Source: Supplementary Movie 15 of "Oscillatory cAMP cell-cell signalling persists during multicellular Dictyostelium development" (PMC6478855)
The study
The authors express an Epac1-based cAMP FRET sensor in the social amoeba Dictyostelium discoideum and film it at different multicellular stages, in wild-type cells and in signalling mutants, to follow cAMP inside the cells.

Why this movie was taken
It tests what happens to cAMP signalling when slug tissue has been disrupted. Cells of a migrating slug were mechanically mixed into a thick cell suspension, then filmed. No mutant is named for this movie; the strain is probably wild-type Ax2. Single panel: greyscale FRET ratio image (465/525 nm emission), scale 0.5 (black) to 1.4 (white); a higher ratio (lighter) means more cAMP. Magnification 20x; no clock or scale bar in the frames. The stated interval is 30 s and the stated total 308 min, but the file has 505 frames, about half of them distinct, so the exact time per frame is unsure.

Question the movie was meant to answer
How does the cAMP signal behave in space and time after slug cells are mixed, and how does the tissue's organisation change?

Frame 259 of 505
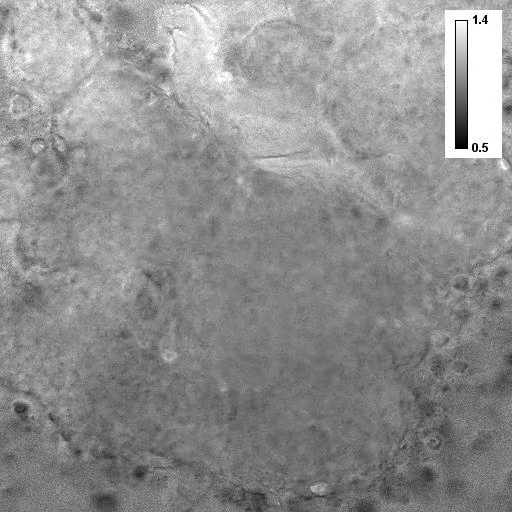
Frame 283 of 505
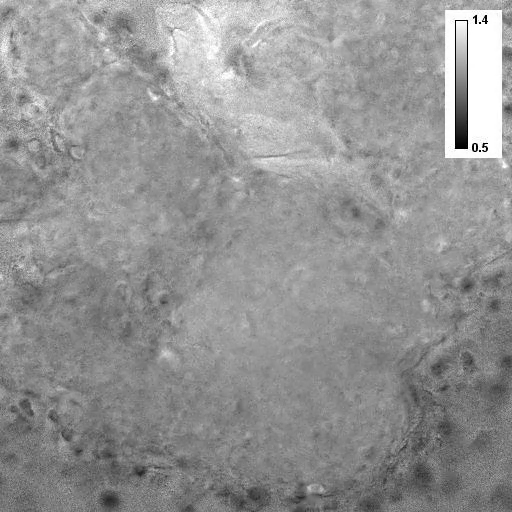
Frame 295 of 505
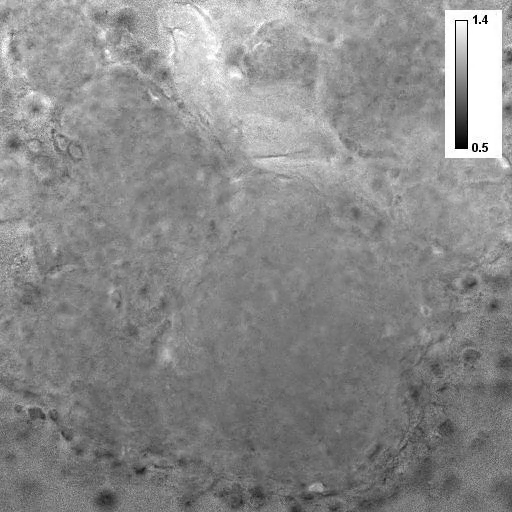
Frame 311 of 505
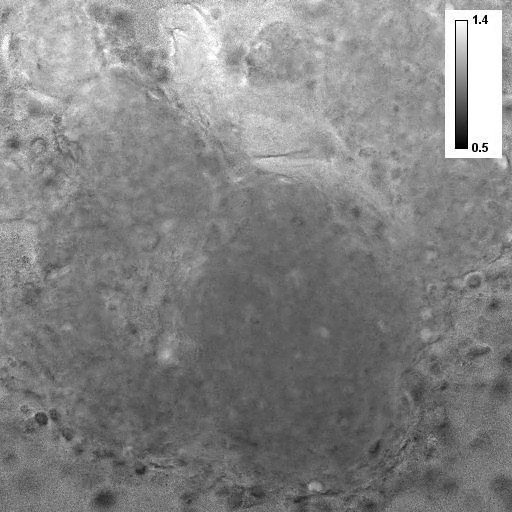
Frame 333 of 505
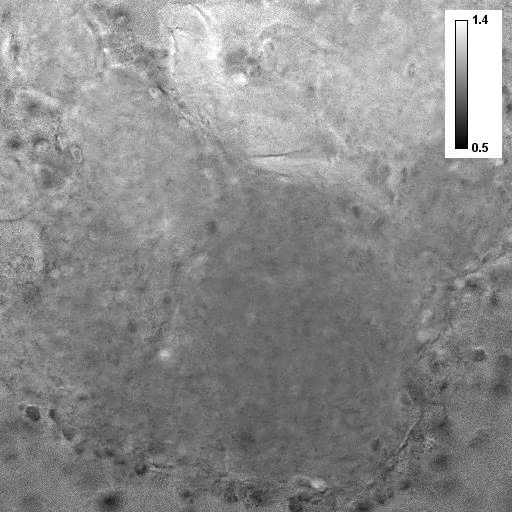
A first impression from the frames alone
Touching masses keep unequal rhythms, yet each later central pulse closely follows a neighbour pulse. Seen: the central mass peaks near 285, 395 and 497, while its neighbour peaks near 264, 274, 324, 376, 390, 415, 430, 460 and 495. Each of these central pulses comes about 11, 5 and 2 frames after a neighbour pulse, although its visible front enters from the outer margin or flank rather than across the seam. Inference: the masses may be independent oscillators, or weakly coupled so that the large mass responds to only some neighbour pulses, as in partial conduction block in other excitable tissues. Two of the three central pulses follow a close neighbour pair, so summed inputs could be needed. Caution: the neighbour fires often enough that three short lags could be chance.

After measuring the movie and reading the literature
Abutting slime-mould masses pulse unequally, trigger link unproven
In one film of re-forming slug tissue, two touching cell masses pulse at different rates, and after the first shared wave no wave was seen to cross their upper join; the idea that one mass triggers the other through that join is not supported by the timing.

The test that would settle coupling, stimulating one mass and watching the other, cannot be run on a film. There is one pair of masses, with three later central pulses, so any timing claim is weak.

When slug tissue is stirred and re-forms, rounded masses brighten as cAMP rises. The unequal rhythms are real: the large central mass peaks near frames 143, 285, 395 and 497, while its upper-left neighbour fires about ten times, often in pairs. The authors plot this in Fig. 9c, whose axis sets a frame at about 30 s. The central intervals, about 70, 55 and 51 minutes, lie beyond the 2-16 minutes of Fig. 10.

The proposed trigger does not stand. At the upper seam the neighbour leads in two of three events, by 9 and 5 frames, and trails by one in the third. Other regions give 9/5/0 or 8/2/34. A few surrogate tests reach p 0.03-0.04, but most do not, and cross-correlation is weak compared with two regions joined by a visible wave. Two doublets without a central response argue against summed inputs.

What is seen is local. Of eight clear neighbour pulses reaching the upper seam after frame 240, five leave no central bump, and for the other three the central front starts elsewhere. Visible crossings are thus none of eight. One earlier pulse, near frame 143, did cross there in the opposite direction. No open gap shows along the upper seam. Three of the five silent pulses came soon after a central pulse and may have met refractory tissue.

Evidence against full separation is equally clear. At the lower-left junction a front passes out of the centre at 391-401 and into it at 492-498, though other pulses fade there. The central mass is therefore not isolated, and a roundabout or out-of-plane link remains possible. Whether contact, matrix, excitability or refractoriness stops waves at the upper seam is untested.

The paper describes centres that compete, then fuse, mentions that colliding slugs' waves sometimes synchronise, and discusses gating between slow and fast oscillating cells. I found no lag or seam analysis. A model predicts unequal centres with faster ones dominating. No other movie tests this; the Movie 12 file is this movie, frame for frame.

I put chance lags and no visible upper-seam crossing at about 50%, and intermittent coupling by another route at about 35%. Imaging many pairs in depth with local cAMP release would decide.

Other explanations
1. Intermittent coupling by another route (lower left, right flank or another depth), with a slowly recovering centre. About 35%. For: lower-left front enters the centre at 492-498 and leaves at 391-401; correlation 0.67-0.71; central intervals are long. Against: lower-left pulses near 381 and 418 and right-flank pulses at 373 and 467 fade before the centre; direction differs between events. One focal plane cannot settle it.
2. Shared slow drive over the field. About 8%. For: whole-field brightness rises near 143, 280, 391 and 497. Against: regional order changes between events.
3. Summed paired inputs (the reader's idea). About 4%. For: pairs 266/276 and 378/391 precede 2 of 3 central pulses. Against: pairs 326/335 and 416/432 do not, and the third central pulse has no close pair.
4. Artefact for the main pulses. About 2%: they travel and the background does not follow; spill may explain small central shoulders.

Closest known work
PMC6478855 (source, opened in large part) is nearest: same experiment, both traces in Fig. 9c, competing centres, and the gating/coupling idea in the Discussion. Left as new: the measured lack of upper-seam crossings (0 of 8) after one earlier crossing, and the long central intervals stated as numbers.
PMC6408547 (opened, passages): model in which cell clusters become centres of size- and density-dependent frequency, and faster centres dominate. Same: unequal centres. Differs: simulated aggregation, larger clusters faster; here the larger mass is slower and not captured.
PMC6345914 (opened, passages): cAMP oscillations fade in slugs, while dissociated slug cells respond to cAMP. Differs: no regenerating masses in the passages read.
PMC10027319 and PMC13441843 (search openings only): wave frequency set at aggregation centres; modelled wave propagation in heterogeneous excitable media, not Dictyostelium.

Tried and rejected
Mean-ROI lags alone (sign changes with ROI). Circular-shift, refractory-spaced and cross-correlation tests of UL-centre coupling (mixed, mostly not significant). Upper right as driver (lag about 13 frames, p 0.09-0.12, at the floor) and right mass (lag about -5 frames). Summed pairs (counterexamples). My first claim of a wholly separate central mass, narrowed to the upper seam after lower-left crossings were measured. Movie 12 file as a replicate (same movie). Movies 8, 11 and 13 (no abutting masses).

